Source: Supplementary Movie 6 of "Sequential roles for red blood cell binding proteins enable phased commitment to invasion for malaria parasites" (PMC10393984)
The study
The authors film live P. knowlesi merozoites, the motile forms released when a mature parasite (schizont) bursts out of its host cell (egress), as they meet red blood cells. They test what two parasite proteins that bind red blood cells, NBPXa and DBPα, do in these encounters.

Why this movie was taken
DBPα binds a receptor on human red blood cells called DARC. An antibody against DARC (Fy6 epitope) stops this binding. Left panel: parasites with human red blood cells and 5 µg/ml control IgG. Right panel: the same with 5 µg/ml anti-DARC. The two panels are separate fields. The images are greyscale transmitted light, with no fluorescent marker. Imaging was at 37 °C, 1 frame per second; the printed clocks run from 0 to about 120 s. The scale bars carry no printed length; stills from this movie in the paper have 5 µm bars.

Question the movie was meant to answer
How do merozoites and the red blood cells they contact behave when DARC is blocked, compared with control IgG?

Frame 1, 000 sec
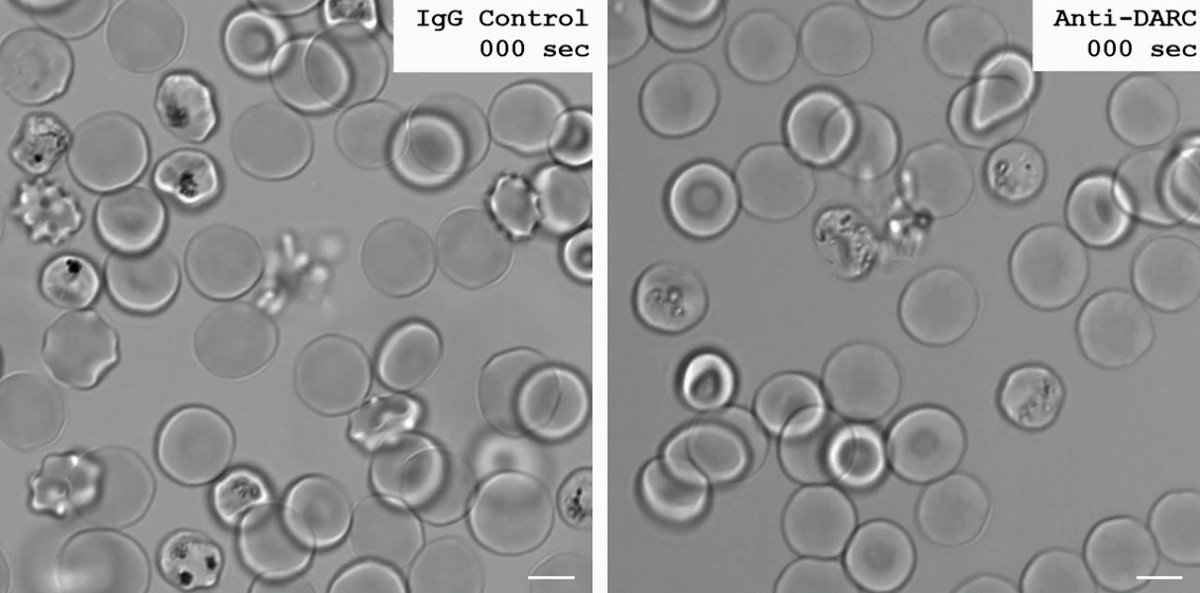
Plasmodium knowlesi merozoites have just been released in both fields and are at the start of their search for a host cell. In each, a loose cluster of small bright bodies lies free among red cells, with no intact host membrane around it. In the anti-DARC field the cluster includes dark granules, probably haemozoin left from haemoglobin digestion, and it sits beside a granular cell that looks like a still-intact infected cell.

From other work, a merozoite attaches, glides and deforms the red cell, brings its apical end to the membrane, forms a tight junction and drives itself in with its actomyosin motor, usually within about a minute. The red cell often then turns spiky (echinocytosis) before recovering. Secreted NBPXa and DBPα act at the surface steps; blocking DARC removes DBPα's partner, so the comparison should show which steps need that bond.

The red cells next to both clusters are still smooth in outline, with no clear indentation or entry, so they give a baseline. Other control cells are already crenated, perhaps from earlier parasite contact or from stress in culture, so only spiking that develops during filming can be tied to these merozoites. Pigmented cells nearby already hold older parasites.

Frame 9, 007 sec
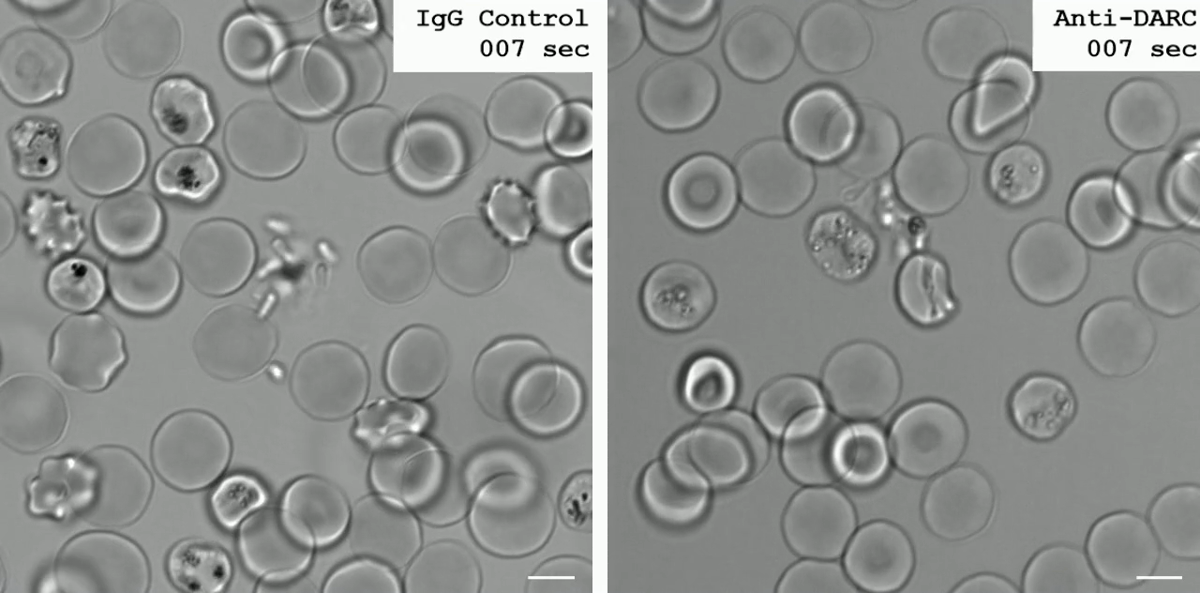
The merozoites are now engaging red cells, and the strongest response so far comes in the field where DARC is blocked. There, the red cell just below the cluster stays round for about 3 s, creases near its upper edge by 4 s, and by 7 s is narrowed and deeply folded, with a notch in its rim. Neighbouring cells keep their shape, so a local pull or wrap by a merozoite is more likely than flow or general stress, though the parasite is hard to separate from the fold. If so, strong deformation does not need the DBPα–DARC bond; NBPXa or other adhesins, coupled to the actomyosin motor, could supply the grip.

In the control, the merozoites disperse as short rods. One appears to travel along the rim of the red cell below the cluster, several micrometres in about 5 s, which fits gliding. That rim is disturbed only briefly and slightly. Neither field shows entry or new spiking yet.

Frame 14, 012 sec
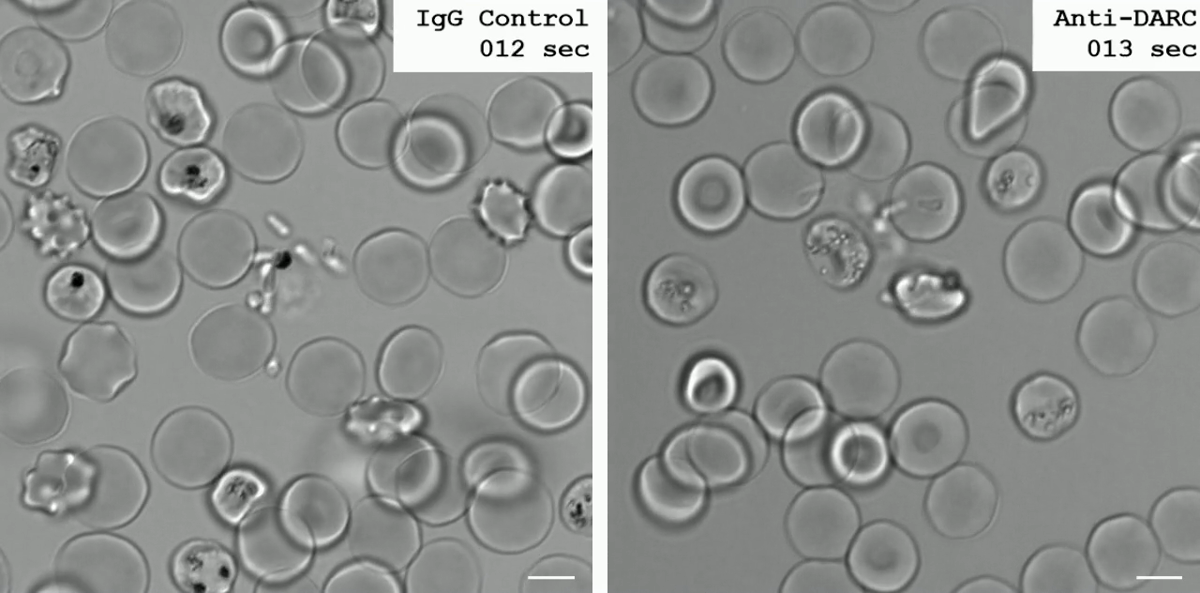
The red cell with blocked DARC keeps being reshaped. Over about 6 s it goes from a narrow fold to a crumpled, flattened body lying crosswise, so the grip on it is sustained and shifting. A small bright body, probably a merozoite, projects from one end at 13 s. The dark granule on its rim is probably haemozoin stuck to it or carried along, so a tug from attached debris may add to the turning.

A second red cell beside this cluster now has a rod-shaped merozoite across its face, first clear at about 11–12 s, while its outline stays round. That fits gliding or surface attachment; focus alone cannot exclude a position just above or below. Contact and strong deformation therefore still appear possible without the DARC bond.

Control merozoites pivot and spread from the now sharply focused pigment remnant. One stays at the rim of the red cell below, which remains smooth apart from this contact. Neither field shows a clear entry or new spiking.

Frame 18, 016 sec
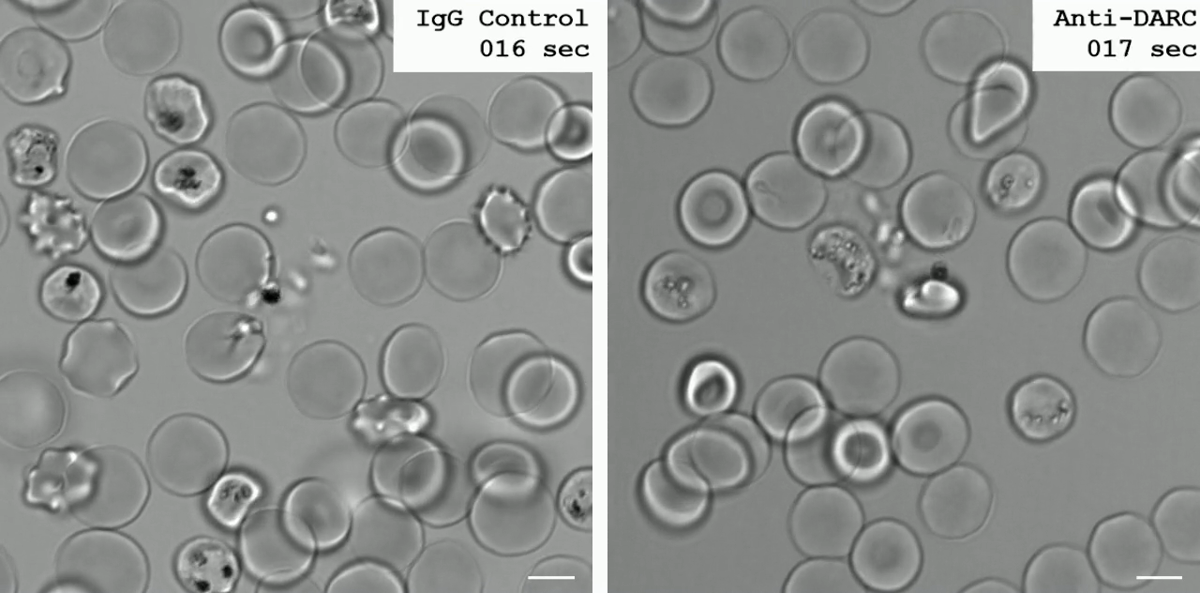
Host-cell deformation now begins clearly in the control too. Merozoites on the red cell below the cluster shift onto its upper rim at 14 s; by 15 s the rim is indented around them, and by 16 s a crease runs across the cell, which has become oval. Going from contact to folding in about 2 s suggests adhesins gripping the membrane while the parasite's motor pulls. Another merozoite lies along the rim of the red cell above, next to the pigment.

With DARC blocked, merozoites still glide. One crosses most of the face of the red cell left of the cluster, roughly 5 µm in 4 s, and the rod on the second red cell moves toward its lower edge. This sustained travel weakens the out-of-focus drift alternative. The folded cell contracts into a compact, bright profile, still held or seen edge-on, with the dark granule perched on it.

So gliding and probably deformation persist without DARC binding. No entry or new spiking is visible in either field.

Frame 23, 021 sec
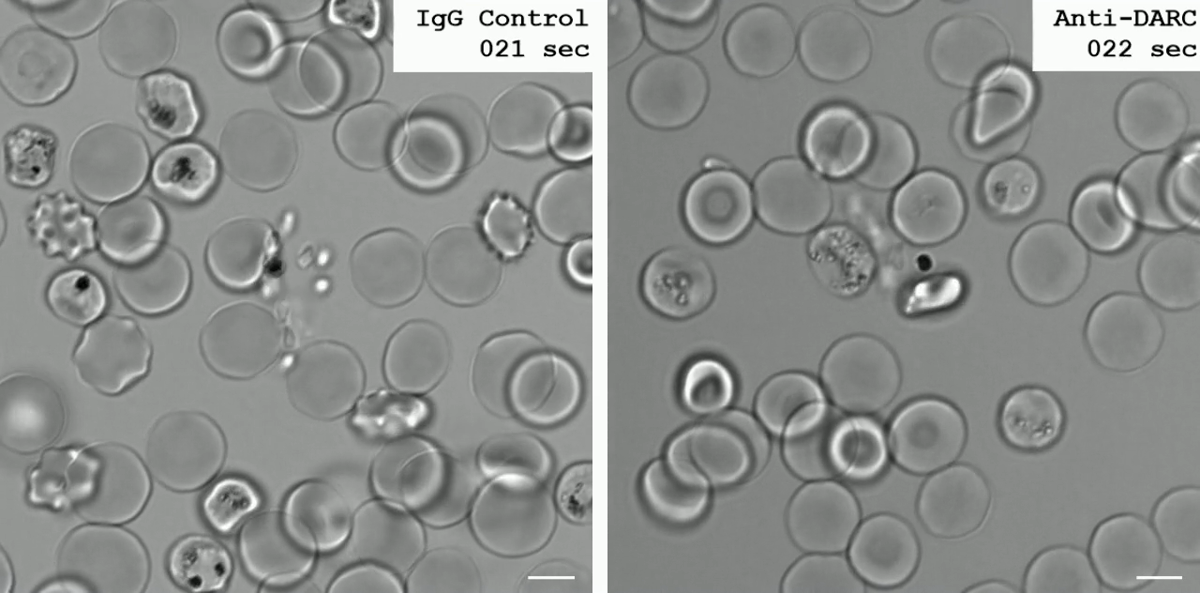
Control merozoites make and lose grip quickly. The red cell below the cluster, still creased at 17 s, rounds up by 19 s as its merozoites shift off the crease to its outer rim. They then line up toward the next red cell, where one bright body reaches the gap. The membrane's elastic recoil alone would not show that the hold failed: in another recording from this study, a host also rounds up just before an end-on merozoite enters. It is the merozoites' onward movement that suggests no tight junction had formed here. The red cell above now narrows and its rim buckles beside the pigment at 20–21 s, where a merozoite has been lying, probably a new grip.

With DARC blocked, a merozoite glides off one red cell onto its left neighbour and along that rim to the top within about 5 s, so detaching and re-engaging do not need the DARC bond. The rod on the second red cell turns back from the edge toward the centre. The folded cell stays compact after the dark granule separates at 18 s, which weakens the idea that debris was tugging on it. No entry or new spiking is visible in either field.

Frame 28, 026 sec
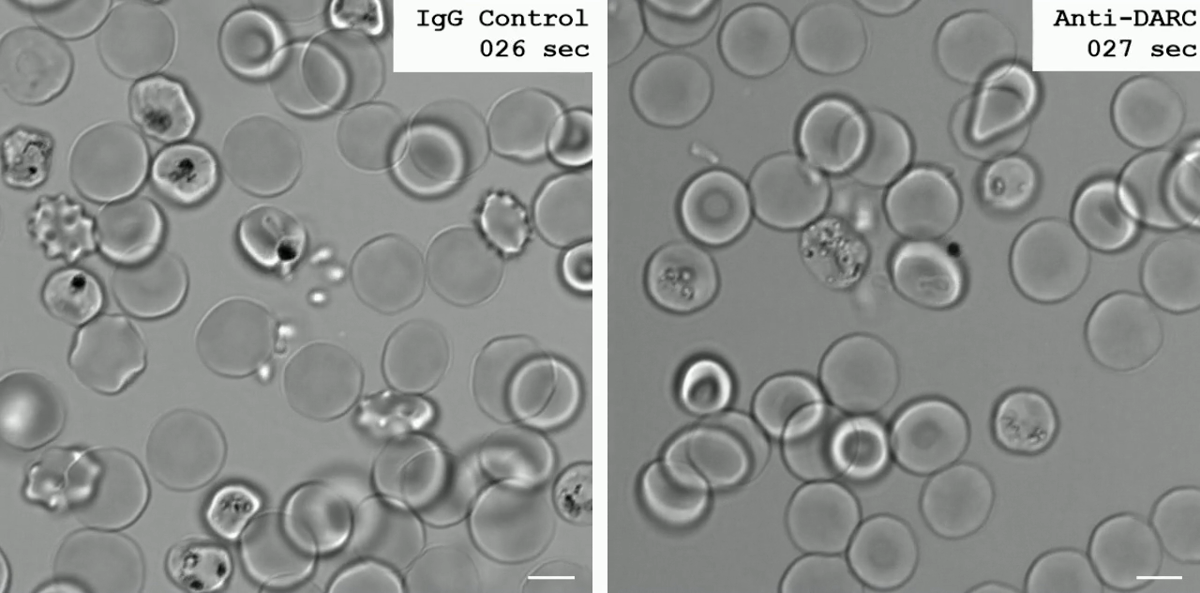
The folded red cell with blocked DARC opens in about 1 s. It is still a narrow, bright profile at 26 s, then a nearly round disc at 27 s, with an elongated body, probably a merozoite, lying across its lower face. Its membrane therefore stayed elastic through some 20 s of distortion. Either the grip slackened or an edge-on cell flipped face-on, and the body could be on the surface or inside, so this is not evidence of entry.

Contact is also being lost there: the merozoite on the left neighbour stands out from the rim and is free by 27 s, and the rod leaves the face of the second red cell. Its attachments remain reversible.

In the control, the upper red cell now folds strongly, narrowing at 23–25 s with a merozoite across it, then partly rounds by 26 s with an elongated body still within its outline. This supports the new grip suggested earlier. The lower cell stays round despite merozoites at its rim, so contact alone does not cause folding. No new spiking is visible.

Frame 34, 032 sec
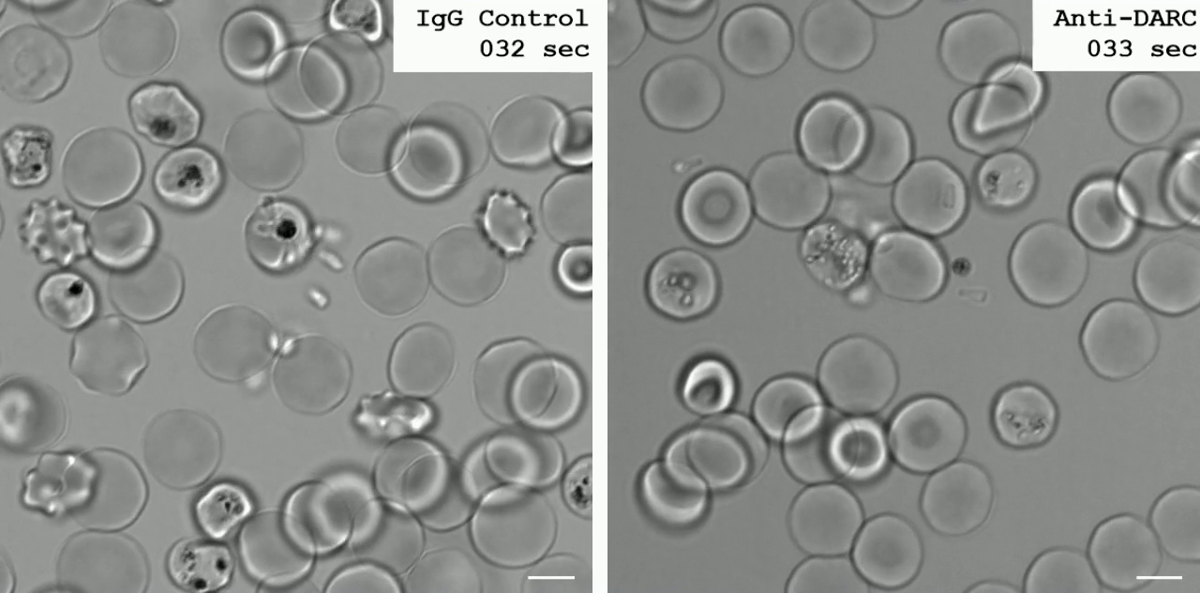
The two treatments now diverge at the cells that were most strongly deformed. With DARC blocked, the long-distorted red cell recovers: its bright fold thins to a faint crease by about 30 s and it is a nearly smooth oval at 33 s. A rod appears at its lower edge around 30–31 s and lies free beside it by 33 s. That is probably the merozoite seen across its face, so it was on the surface and let go without entering. Another rod lies across the red cell above, after slight disturbance of that rim from about 29 s, so merozoites can still engage.

In the control, the upper red cell rounds up by 29–30 s but keeps creases and bright bodies near the pigment, so a merozoite may still be held there, or already entering; overlap with the pigment prevents a decision. Two merozoites now sit between the lower red cell and its right neighbour, and the cells close together around them by 28–29 s and stay joined. They probably tether both membranes, though drift could have closed the gap. No new spiking is visible.

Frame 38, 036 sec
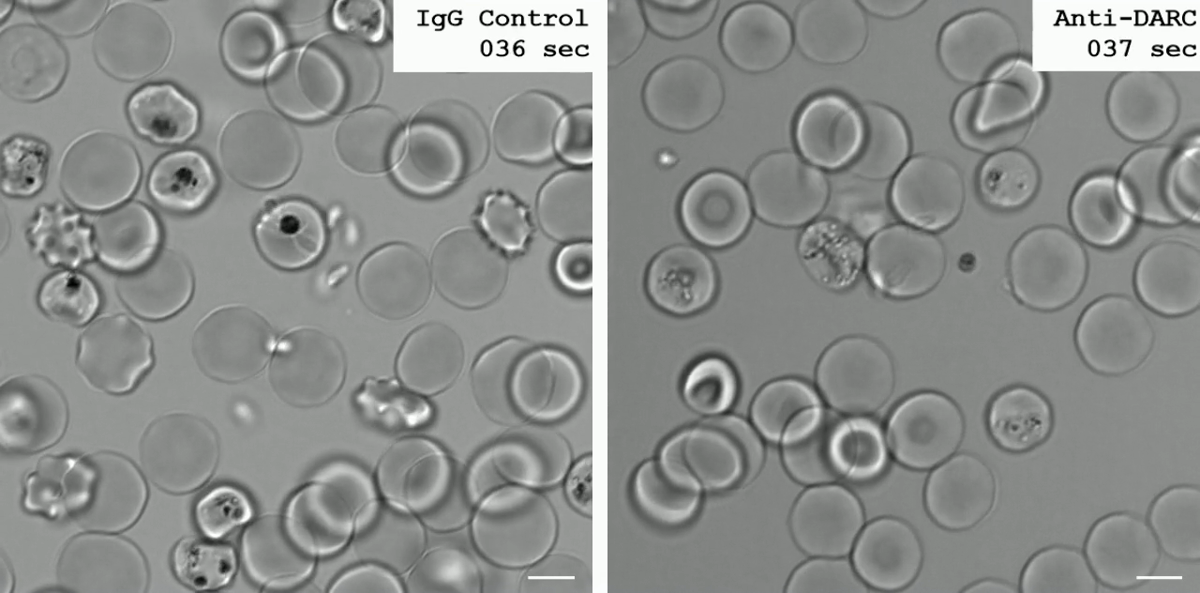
Merozoites with DARC blocked keep searching after letting go. The rod freed beside the recovered red cell crosses about 4 µm of open space in 4 s, while the nearby pigment granule hardly moves, and reaches what appears to be the rim of the next red cell by 37 s. That favours motility, probably gliding on the glass, over simple flow. Another rod appears on the recovered cell's face at 34–35 s, and the one on the cell above moves to its lower rim and is lost from its face. Both cells stay nearly round, so these contacts do not renew the strong deformation.

In the control, the upper red cell rounds up further, but fine creases still radiate from the pigment and a small knob persists at its opposite rim. Its membrane is probably still held there, although attached pigment could contribute. Bright bodies stay at the junction of the two lower cells while a blurred merozoite below drifts away. Neither field shows clear entry or new spiking.

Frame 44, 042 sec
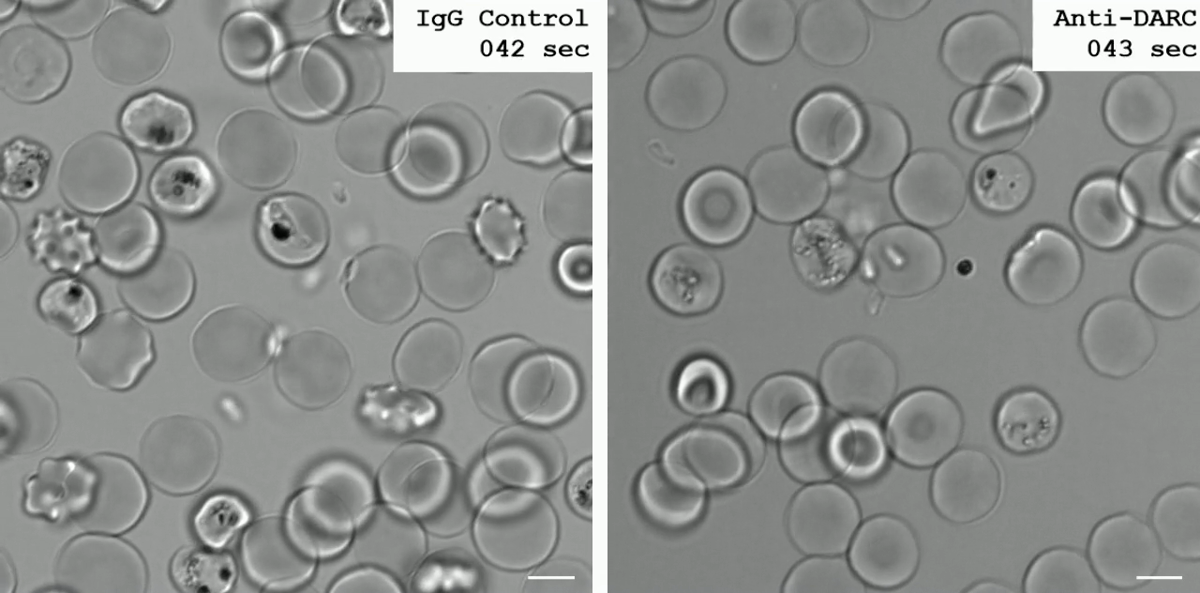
A merozoite with DARC blocked has found a second host and starts deforming it, so grip and pulling can be rebuilt after letting go. The rod that crossed open space to the next red cell has probably moved up its rim. From 41 to 43 s that rim dents and folds around a bright body, while the nearby pigment granule barely moves. The recovered cell is also engaged again: its upper rim notches at about 39–40 s, then smooths as bright rods lie across its face. This again argues that NBPXa or other adhesins can supply the traction without DBPα–DARC binding.

In the control, a merozoite leaves the area beside the pigmented cell, reaches a fresh red cell by 39–40 s and lies in a shallow rim indentation by 42 s. The upper cell keeps shifting creases and a slender body beside the pigment, which could be a fold or a parasite. The two lower cells stay joined by bright bodies. Neither field shows clear entry or new spiking attributable to these merozoites.

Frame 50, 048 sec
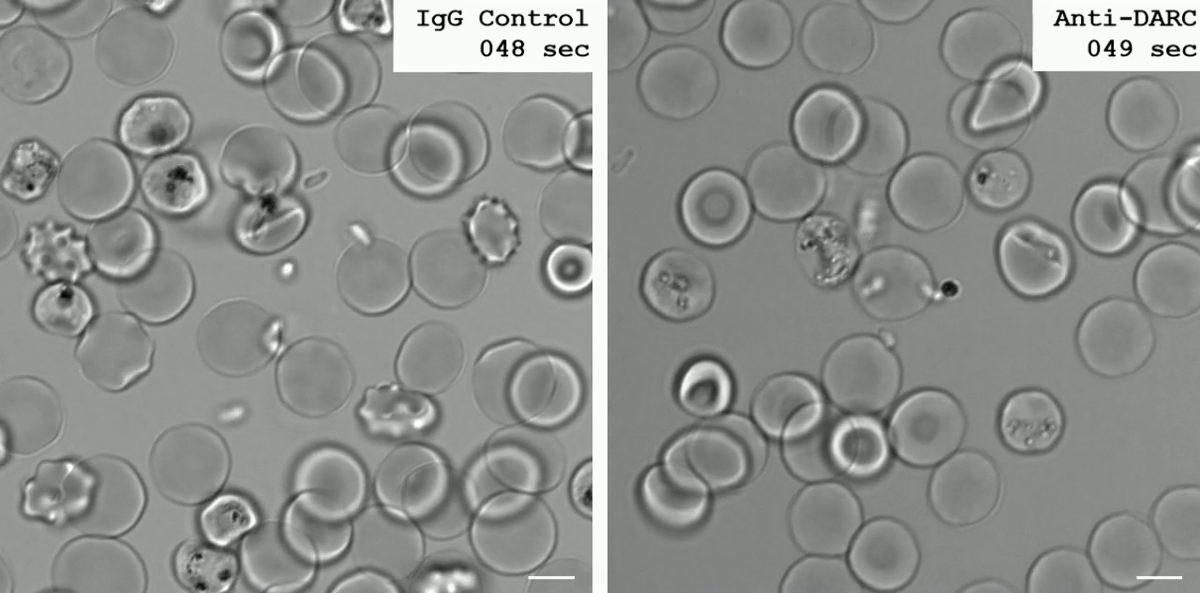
A control merozoite now appears to be pulling on two hosts at once. Creases on the upper red cell shift around the pigment at 43-46 s. Its rim knob meets the red cell above, which puckers at 47-48 s as the first cell folds again. Adhesive contacts at the junction, probably from a merozoite there, would transmit force to both membranes, though sticky pigment could help bridge them. The two lower cells separate while bright bodies stay on the left one, so that link was reversible. On the fresh red cell, the merozoite swings outward and stands end-on by 47-48 s as the indentation smooths. This could be apical reorientation or detachment; polarity cannot be seen.

With DARC blocked, the second host's rim notch develops into a crease across an oval cell by 49 s, so traction strengthens. A rod crosses the recovered cell to its far rim, beside the pigment, in about 4 s, and another leaves its lower edge for the cell below. Neither field shows clear entry or new spiking.

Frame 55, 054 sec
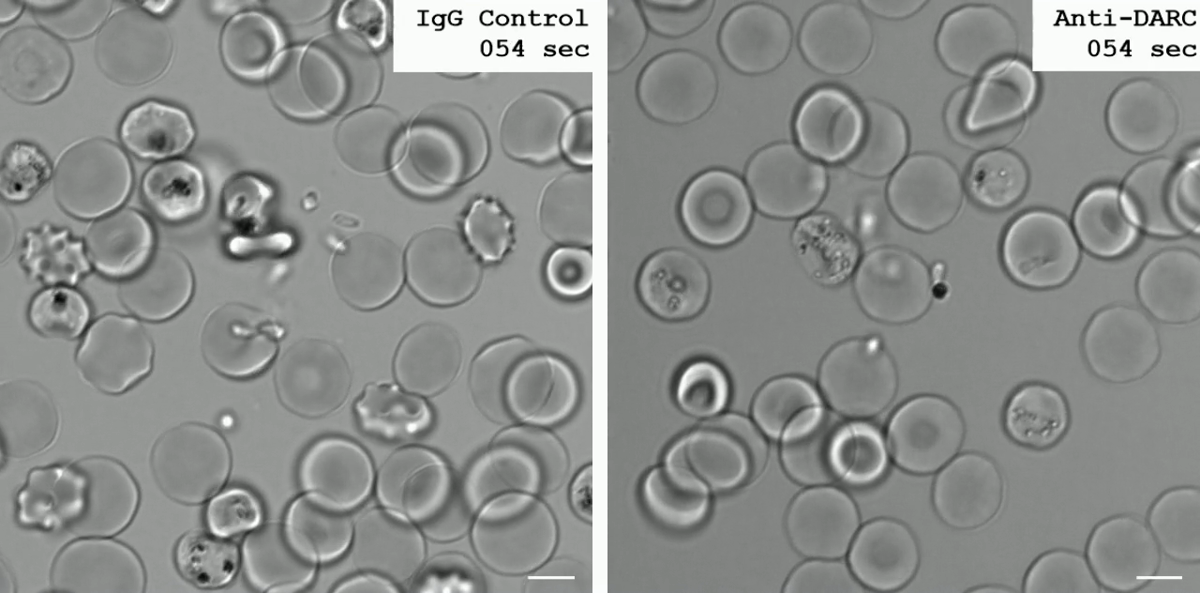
Two control merozoites now grip the lower-left red cell together. A rod beside a second bright body at its rim reaches inward over the cell's face at 49-51 s, and by 52 s the membrane creases around them and the rim pinches, persisting at 54 s. The inner body is already about as long as a free merozoite (roughly 2-2.5 µm) and the other meets it end to end, so they look like a pair pulling on the surface rather than one parasite pinched by a junction. Whether either is apically anchored cannot be seen. Around the pigment, the host first gripped there turns edge-on by 50-51 s, and the cell above folds progressively, crumpling by 54 s. Force therefore still passes between the two membranes. On the fresh cell, one rod comes away while a small body stays at the rim.

With DARC blocked, the second host relaxes: still creased at 52 s, it is nearly round at 53 s and smooth-rimmed at 54 s, with a faint elongated body across it, on or inside the cell. Another merozoite leaves the recovered cell's rim for the pigment granule; one settles end-on at the rim of the cell below without deforming it. No new spiking is visible.

